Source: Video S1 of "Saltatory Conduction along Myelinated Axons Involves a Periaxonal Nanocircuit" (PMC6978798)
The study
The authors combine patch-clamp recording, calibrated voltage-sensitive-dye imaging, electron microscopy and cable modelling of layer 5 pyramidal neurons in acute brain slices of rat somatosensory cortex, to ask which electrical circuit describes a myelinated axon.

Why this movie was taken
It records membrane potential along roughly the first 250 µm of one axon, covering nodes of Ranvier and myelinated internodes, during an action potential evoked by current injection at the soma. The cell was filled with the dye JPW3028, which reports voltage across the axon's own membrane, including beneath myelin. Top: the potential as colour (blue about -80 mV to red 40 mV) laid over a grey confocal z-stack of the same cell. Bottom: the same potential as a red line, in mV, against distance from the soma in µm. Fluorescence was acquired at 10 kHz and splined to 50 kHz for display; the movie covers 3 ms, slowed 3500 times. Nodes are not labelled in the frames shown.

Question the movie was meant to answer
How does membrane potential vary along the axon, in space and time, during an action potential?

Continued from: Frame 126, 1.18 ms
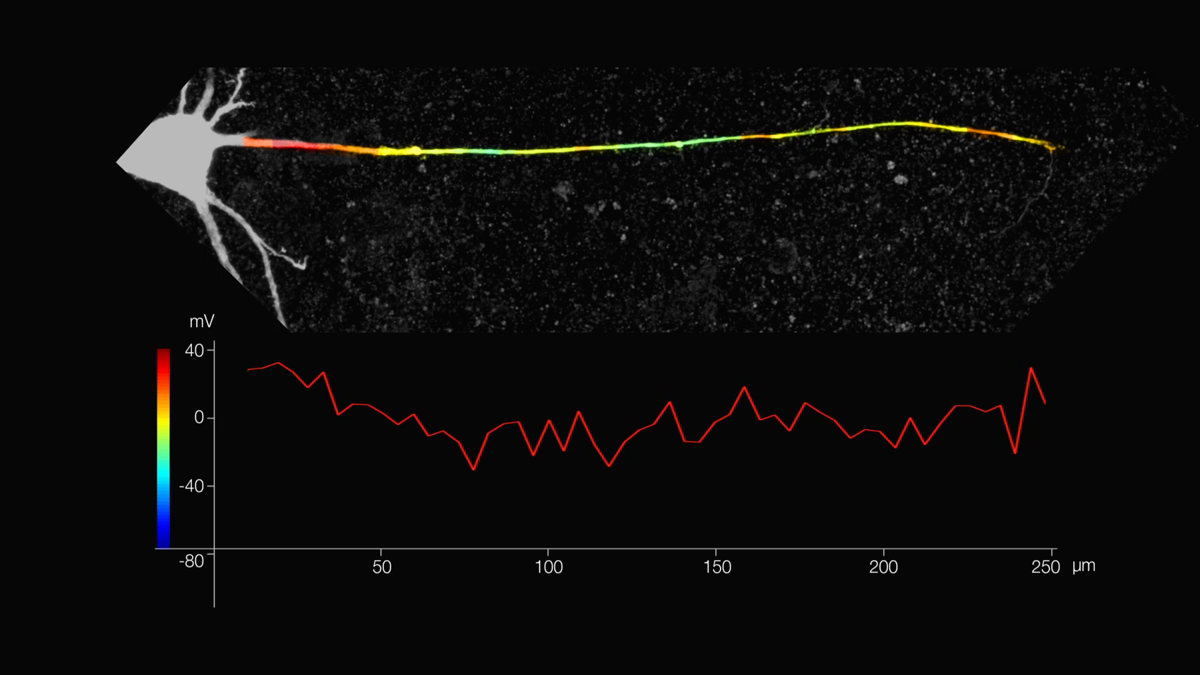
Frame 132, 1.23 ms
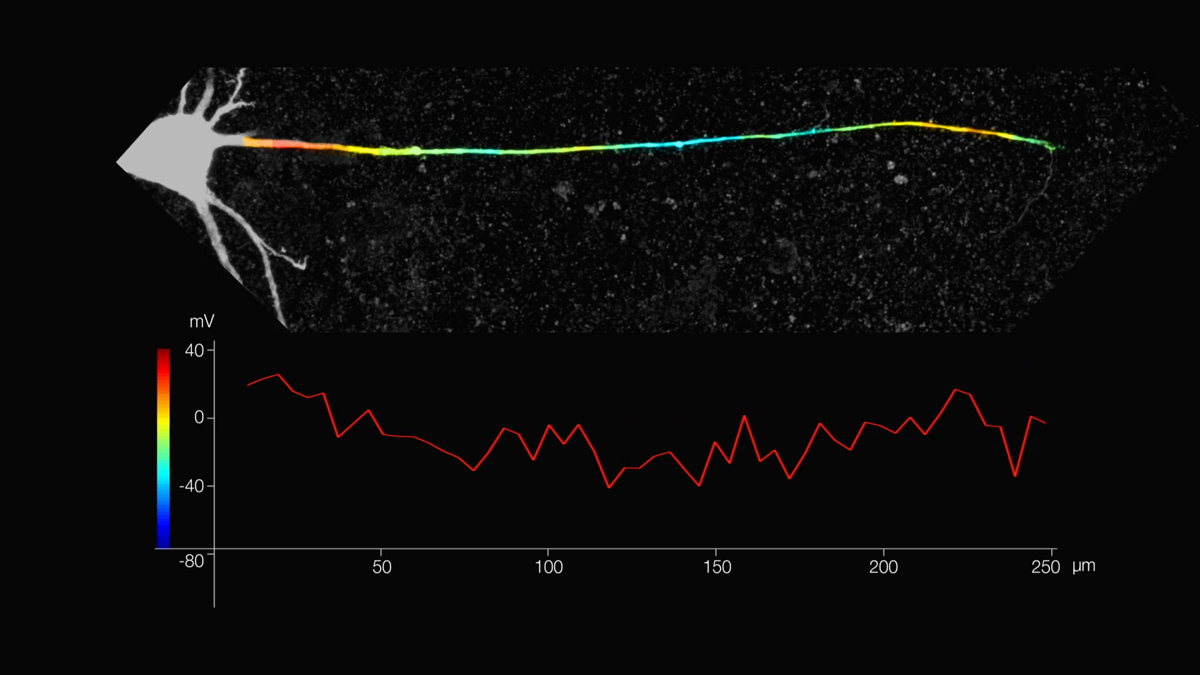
The spike's spatial pattern has partly inverted: internodal axolemma is now more depolarised than neighbouring nodes. The nodes keep repolarising by about 30 mV, from about +10 to −20 mV at the first two and from +30 to 0 mV at the third. Yet the 85–110 µm internode holds near −5 to −25 mV, and the 195–210 µm stretch rises slightly, to between 0 and −10 mV. Membrane near 221 µm reaches about +17 mV, then levels off.

This is further support for internodal lag. With nodal K⁺ current or leak pulling the core down, charge on the internodal axolemma probably drains slowly through the resistive periaxonal space. The short internode between the first two nodes instead falls by roughly 10–30 mV, perhaps because both ends are close to nodes; the internode's part next to the first node, near 118 µm, also falls.

The initial segment drops to about −10 mV near 55–60 µm, while membrane at 10 µm declines more slowly, to +19 mV.

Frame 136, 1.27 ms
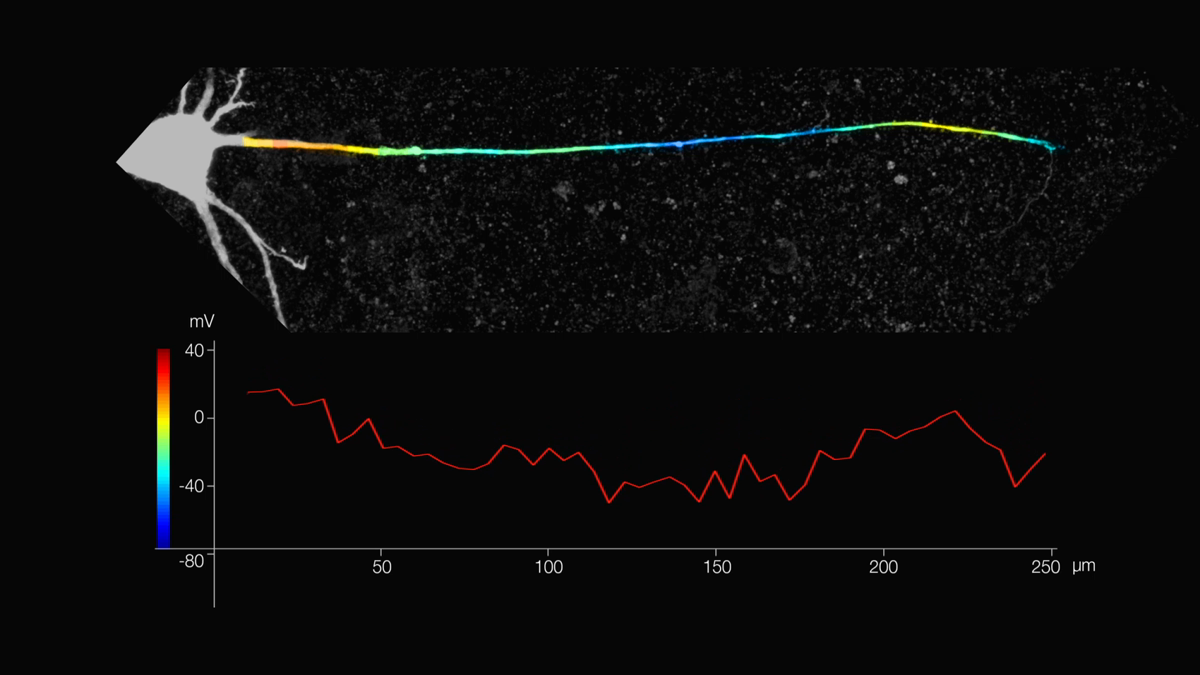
The axon has moved fully into repolarisation, with internodal axolemma now joining the fall but still trailing the nodes. At the first two nodes the decline is easing: they lose only about 12–19 mV, to about −35 to −48 mV. Na⁺ channel inactivation and a shrinking K⁺ driving force probably slow it, and charge returning from the internodes may help hold the core up. The third node, which fired later, still drops by about 20–30 mV, to between −20 and −30 mV.

The 85–110 µm internode falls to about −16 to −28 mV, yet stays above the first node. Farther out, 195–212 µm barely changes, at about −5 to −12 mV, so its lead over the third node widens. This lingering charge fits slow discharge through a resistive periaxonal space, although sparse internodal K⁺ current could also prolong it.

The short internode repolarises with its flanking nodes. Membrane at 10 µm remains near +15 mV, probably still slowed by the soma.

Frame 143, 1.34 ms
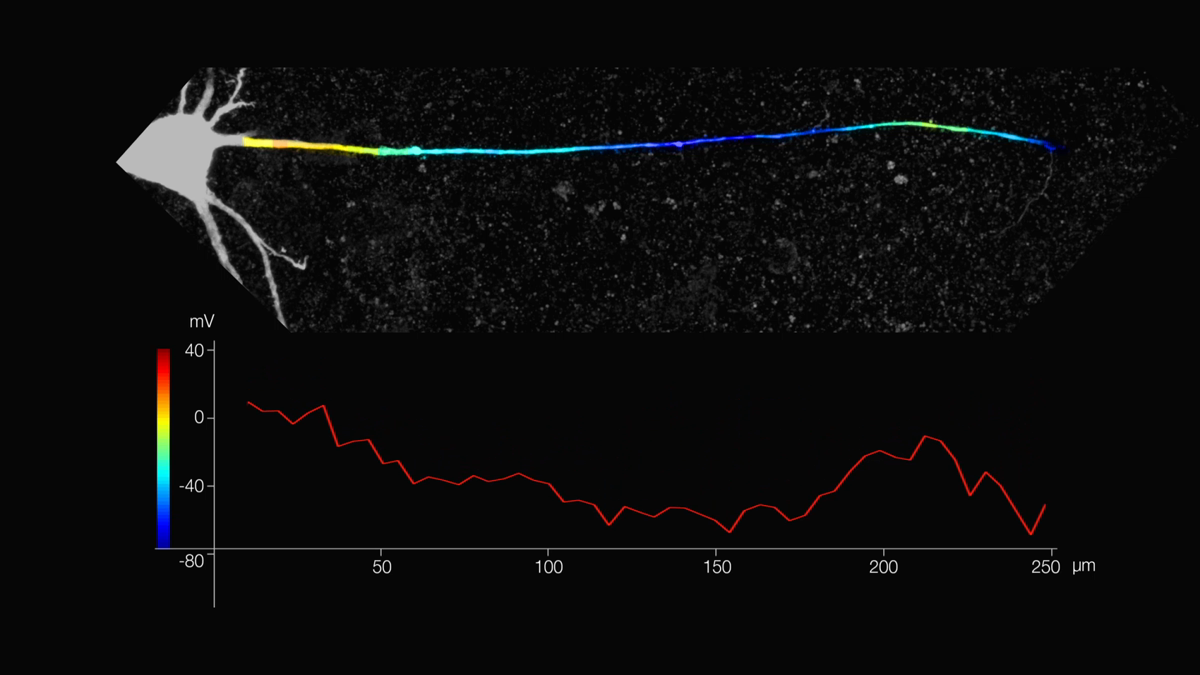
The distal internode is now discharging from its ends inward, while the nodes approach rest. Membrane near 221–226 µm, toward the third node, falls by about 30–40 mV, whereas 195–212 µm loses only about 5–15 mV. The most depolarised membrane is therefore left near 212 µm, at about −11 mV and roughly midway between the second and third nodes. A periaxonal space that is resistive along its length would do this: charge escapes fastest near the nodes and lingers farthest from them. Low K⁺ conductance in the internode could add to the delay.

The third node, last to fire, catches up, dropping from about −20 to −40 mV to between −50 and −70 mV. The first two fall more slowly, to about −55 to −60 mV, probably as K⁺ driving force shrinks. The 85–100 µm internode falls to about −33 to −40 mV, still some 20 mV above the first node.

Membrane at 10 µm remains near +9 mV, so the soma probably still feeds current into the repolarising axon.

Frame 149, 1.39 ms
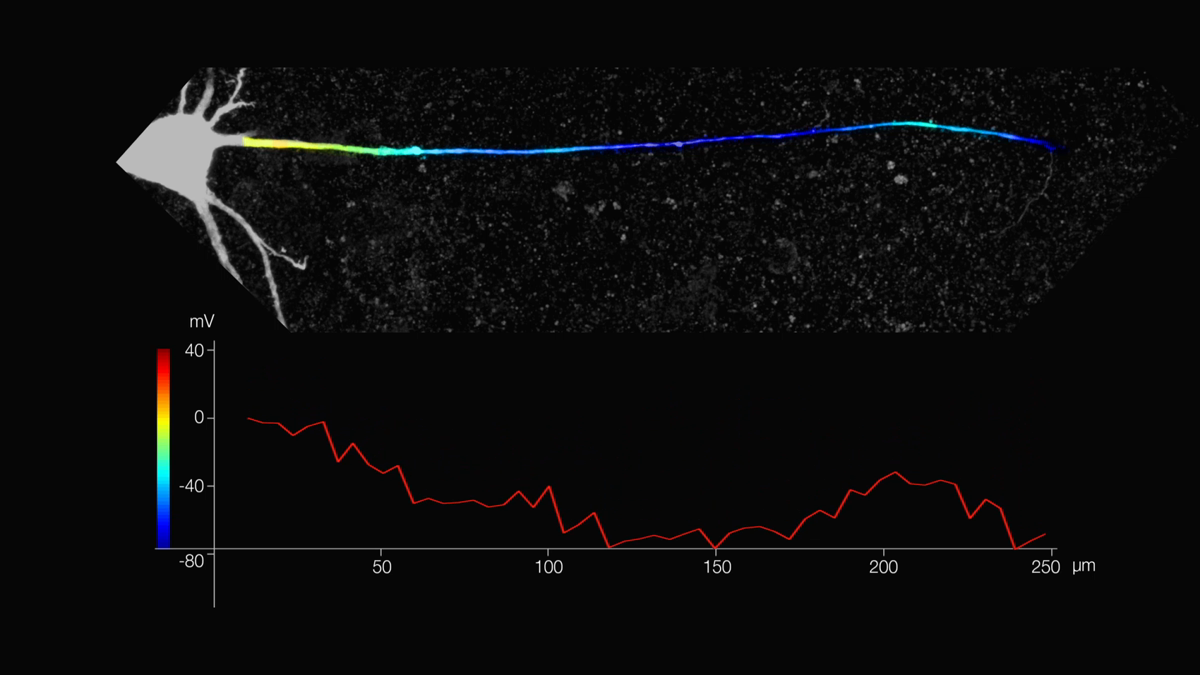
The nodes have nearly returned to rest, while the longer internodes still hold charge and are now discharging through their middles as well. The 130 µm node falls about 15 mV and the 175 µm node about 10 mV, to around −70 mV, and the third reaches about −70 to −75 mV. No afterhyperpolarisation below the starting level is clear.

The distal internode loses about 10–25 mV, leaving a broad dome between 200 and 222 µm at −32 to −40 mV, some 35 mV above its flanking nodes. With the nodal core no longer depolarised, this gradient most likely reflects stored charge draining through the resistive periaxonal space, although low internodal K⁺ conductance could contribute. The 65–85 µm internode falls to about −50 mV; the short one now matches its nodes, as expected if shorter internodes discharge faster.

Membrane at 10 µm declines to about 0 mV, still trailing near the soma.

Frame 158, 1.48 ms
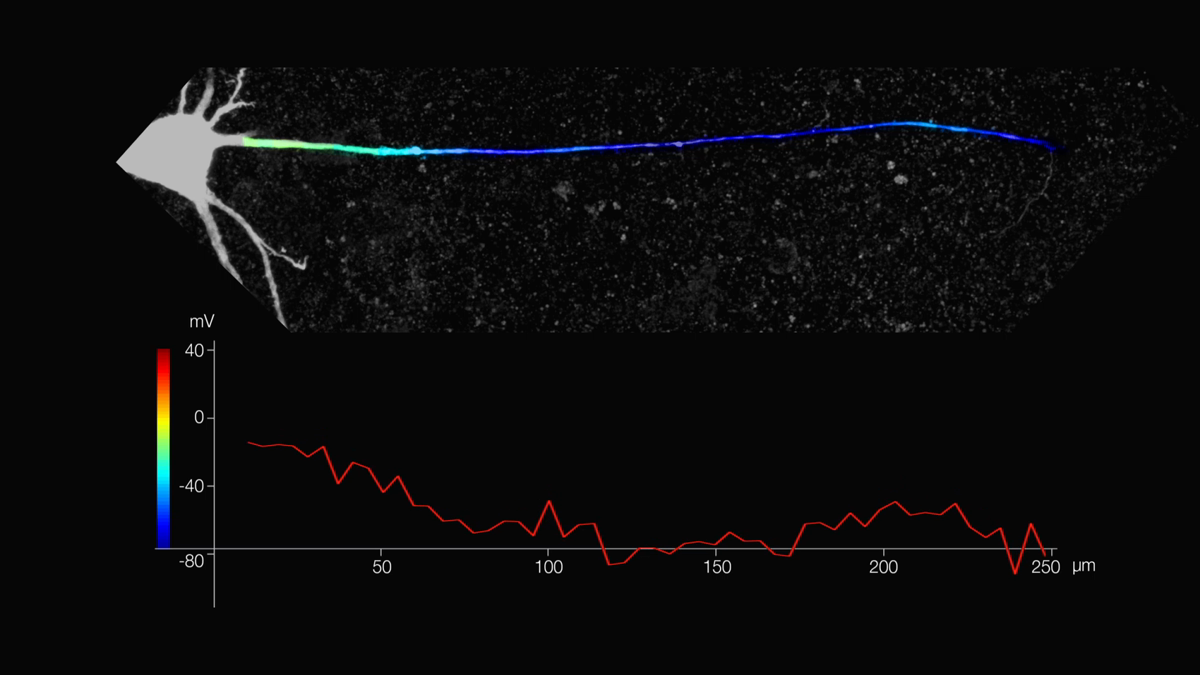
The internodes are giving up most of their remaining charge, but more slowly than before. In the distal internode, the middle (about 200–220 µm) falls by roughly 12–20 mV to between −49 and −57 mV, while the shoulder near 180–185 µm loses only about 7 mV. The dome therefore flattens, but still stands roughly 20 mV above the second node, whose points now read −63 to −81 mV. A slowing fall as the gradient shrinks is what discharge through a resistive periaxonal space should produce. The 65–85 µm internode declines too, to about −60 to −67 mV.

Membrane at 118–123 µm, beside the first node, reaches about −85 mV, and one point of the second node about −80 mV. These same points already read about −76 to −82 mV before the spike, so no afterhyperpolarisation is established. The deeper dip near 240 µm was also present beforehand.

Membrane at 10 µm drops to about −14 mV, so the proximal axon remains the most depolarised stretch, probably held up by the slower soma.

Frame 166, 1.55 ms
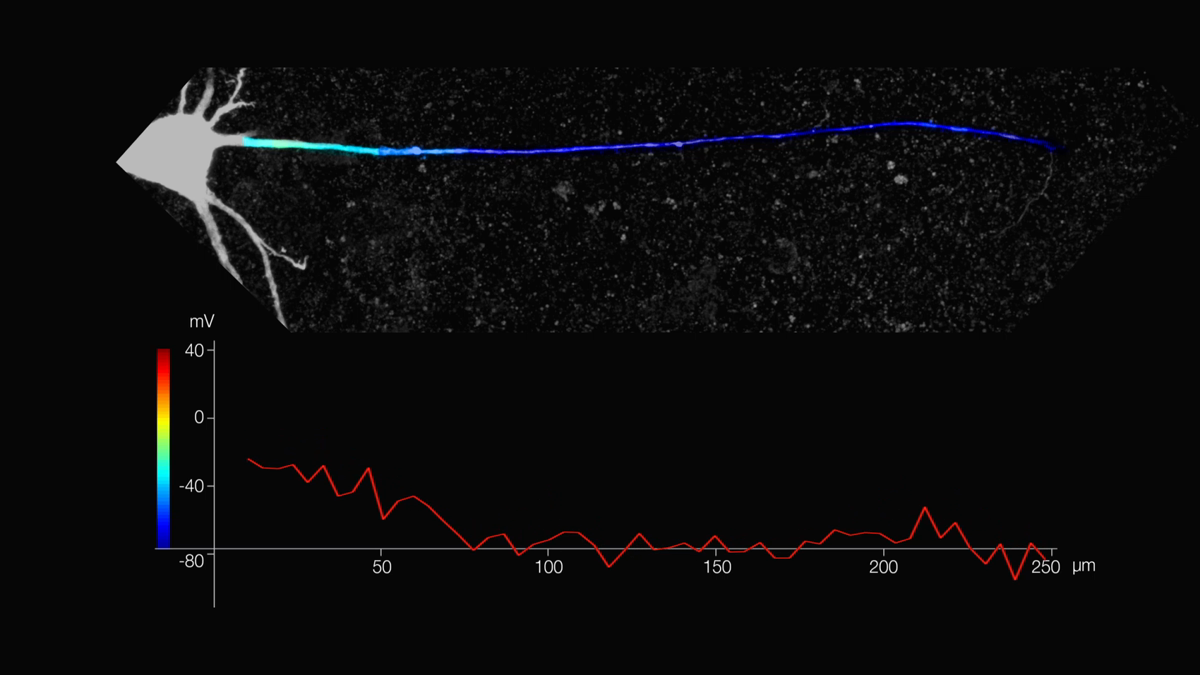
The myelinated axon is now almost back at rest, while the initial segment is still repolarising. In the distal internode, membrane between 200 and 222 µm mostly falls by 10–18 mV, to about −60 to −75 mV, and the shoulder near 177–185 µm loses another 5–10 mV. The dome has shrunk to a remnant close to the noise; the peak near −53 mV at 212 µm is not shared by its neighbours. Most of the charge left on the internodal axolemma has therefore drained, some 0.2 ms after the nodes neared rest. The internode at 78–100 µm also settles, near −70 to −80 mV.

Membrane at 10 µm falls to about −25 mV, and potential drops from about −47 mV at 60 µm to −78 mV at 78 µm. The slower soma probably still feeds this proximal depolarisation, while nodal K⁺ current may help hold the axon beyond near rest. No second spike starts, probably because initial segment Na⁺ channels remain largely inactivated. A small nodal afterhyperpolarisation remains unresolved.

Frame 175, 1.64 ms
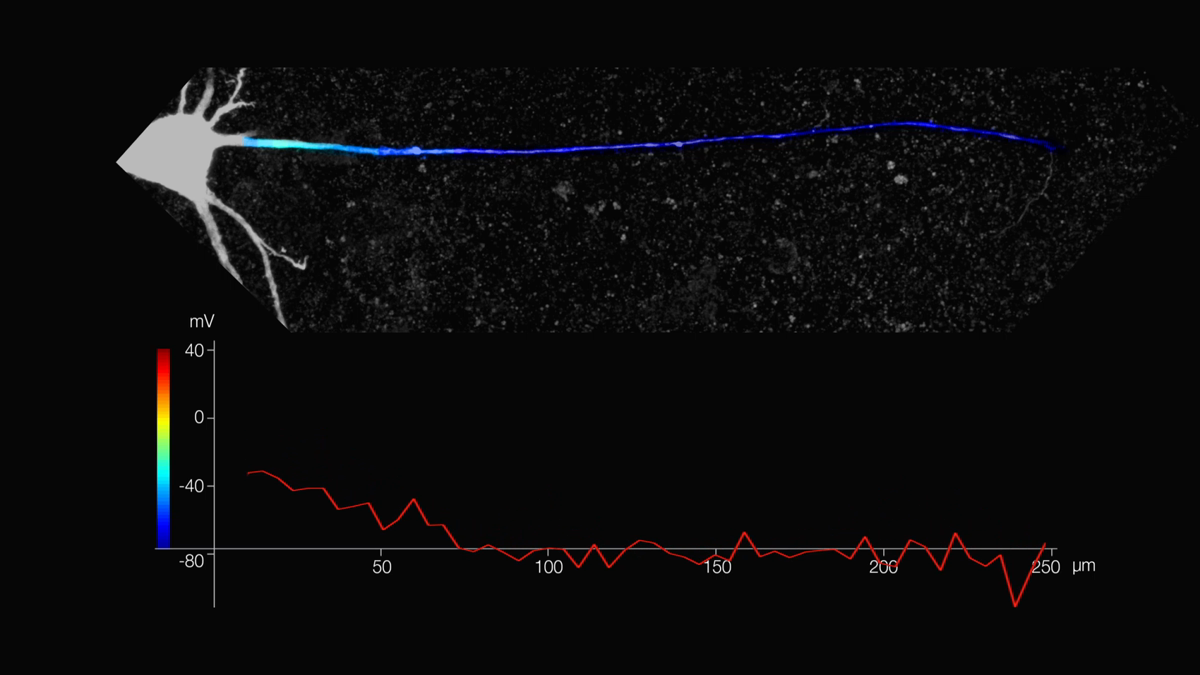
The myelinated axon has returned to rest along its recorded length, leaving only the initial segment region still repolarising. The last charge held on the distal internode has drained: membrane at 185–200 µm falls from about −67 mV to baseline and the 212 µm peak from about −53 to −75 mV, leaving only isolated, noise-sized bumps.

Closer in, 10 µm declines from about −24 to −32 mV, more slowly than before, while 37–46 µm loses roughly 10–20 mV. This gradient toward the soma still fits slow somatic repolarisation feeding current outward. The remaining drop to about −77 mV by 73 µm may mark the start of myelin, where a shared periaxonal potential would hide part of any core depolarisation; nodal K⁺ current could also contribute.

The first two probable nodes, at about −72 to −82 mV, give no clear afterhyperpolarisation. The dip near 240 µm reaches about −110 mV, below any likely K⁺ equilibrium potential; that point already read about −94 mV before the spike, so a local calibration offset plus noise is the likely cause.

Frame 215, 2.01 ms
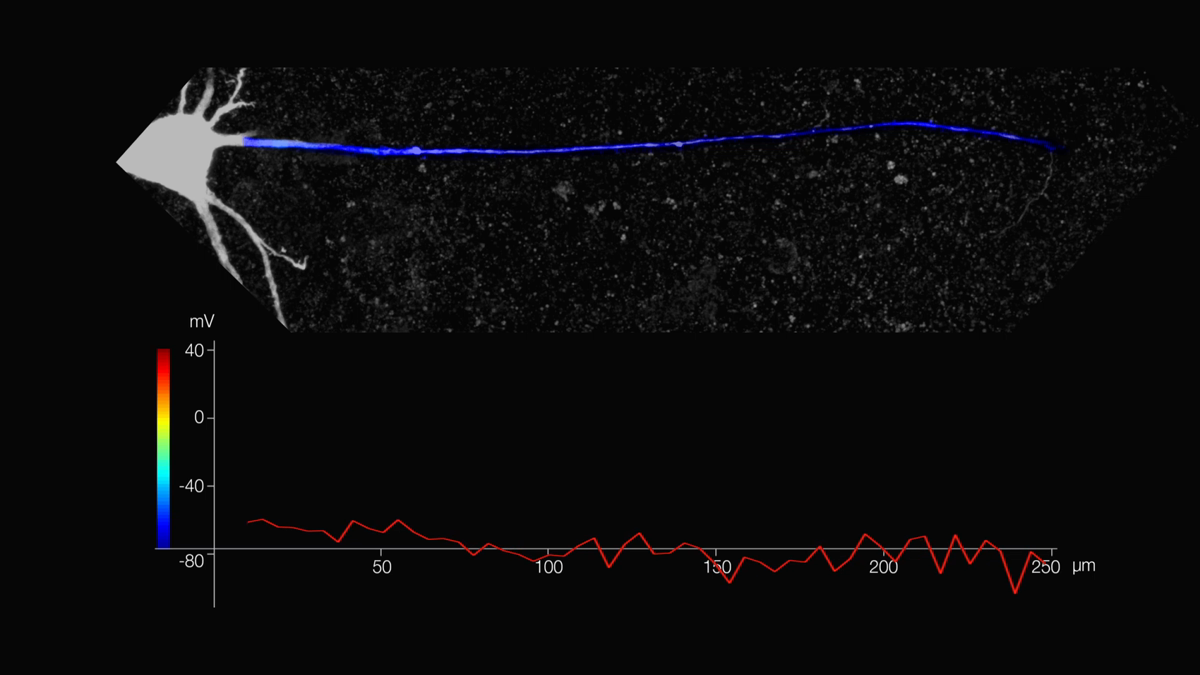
The initial segment region is finishing its repolarisation in two phases. Membrane at 10 µm drops quickly from about −33 to −54 mV in the first 0.12 ms, then only to about −62 mV over the next 0.25 ms. The steep gradient along the first 65 µm largely levels, leaving this stretch some 5–15 mV above rest, close to the proximal level seen before the spike. The slowing fits shrinking K⁺ driving force and closing K⁺ channels, while the soma and dendrites, or the injected current if still on, probably sustain the remainder. In layer 5 neurons, such slow current often produces an afterdepolarisation.

Farther out there is no second spike or travelling depolarisation. The axon between 150 and 190 µm averages about −85 mV from about 1.7 ms, some 8–10 mV below its starting level, whereas before the spike this stretch wandered by only about 3 mV. Lingering K⁺ conductance may therefore be producing a weak afterhyperpolarisation. It is not confined to the probable node, however, and slow baseline drift could also explain it.

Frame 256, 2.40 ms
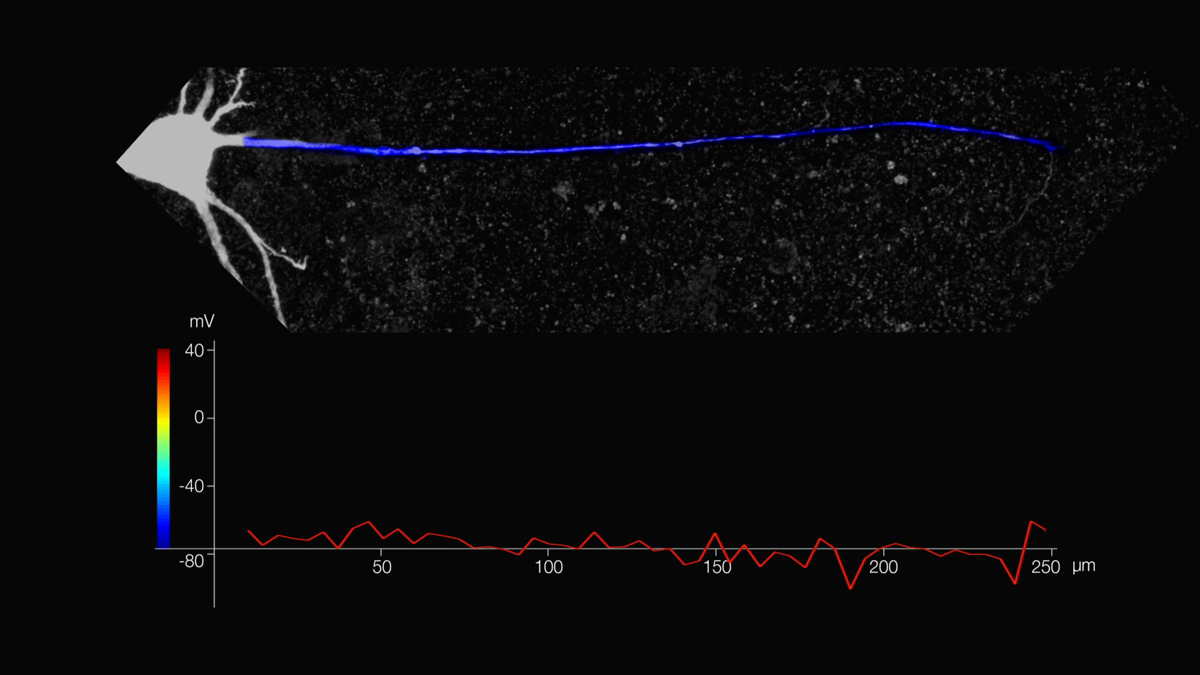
The initial segment region has almost finished repolarising, and the rest of the axon stays quiet. Membrane at 10–30 µm mostly loses only about 5–8 mV over 0.4 ms, ending mostly between −66 and −74 mV, while the 40–60 µm stretch, at about −61 to −74 mV, changes little. This proximal axon therefore keeps a shallow depolarisation of some 5–10 mV over the axon beyond 80 µm. A small remnant that declines this slowly fits charge leaving the soma and dendrites, or current injection still running, rather than renewed Na⁺ entry.

The dip at 150–190 µm has mostly recovered, averaging about −77 mV by 2.1–2.2 ms, as a brief afterhyperpolarisation might. But a dip of similar size, to nearly −90 mV, then appears at 205–240 µm without a spike just before it and is largely gone by 2.4 ms. Such wandering makes noise or baseline drift the simpler reading, and the afterhyperpolarisation remains unproven. The new peak near 245 µm is also probably noise, and no internode shows lingering charge.

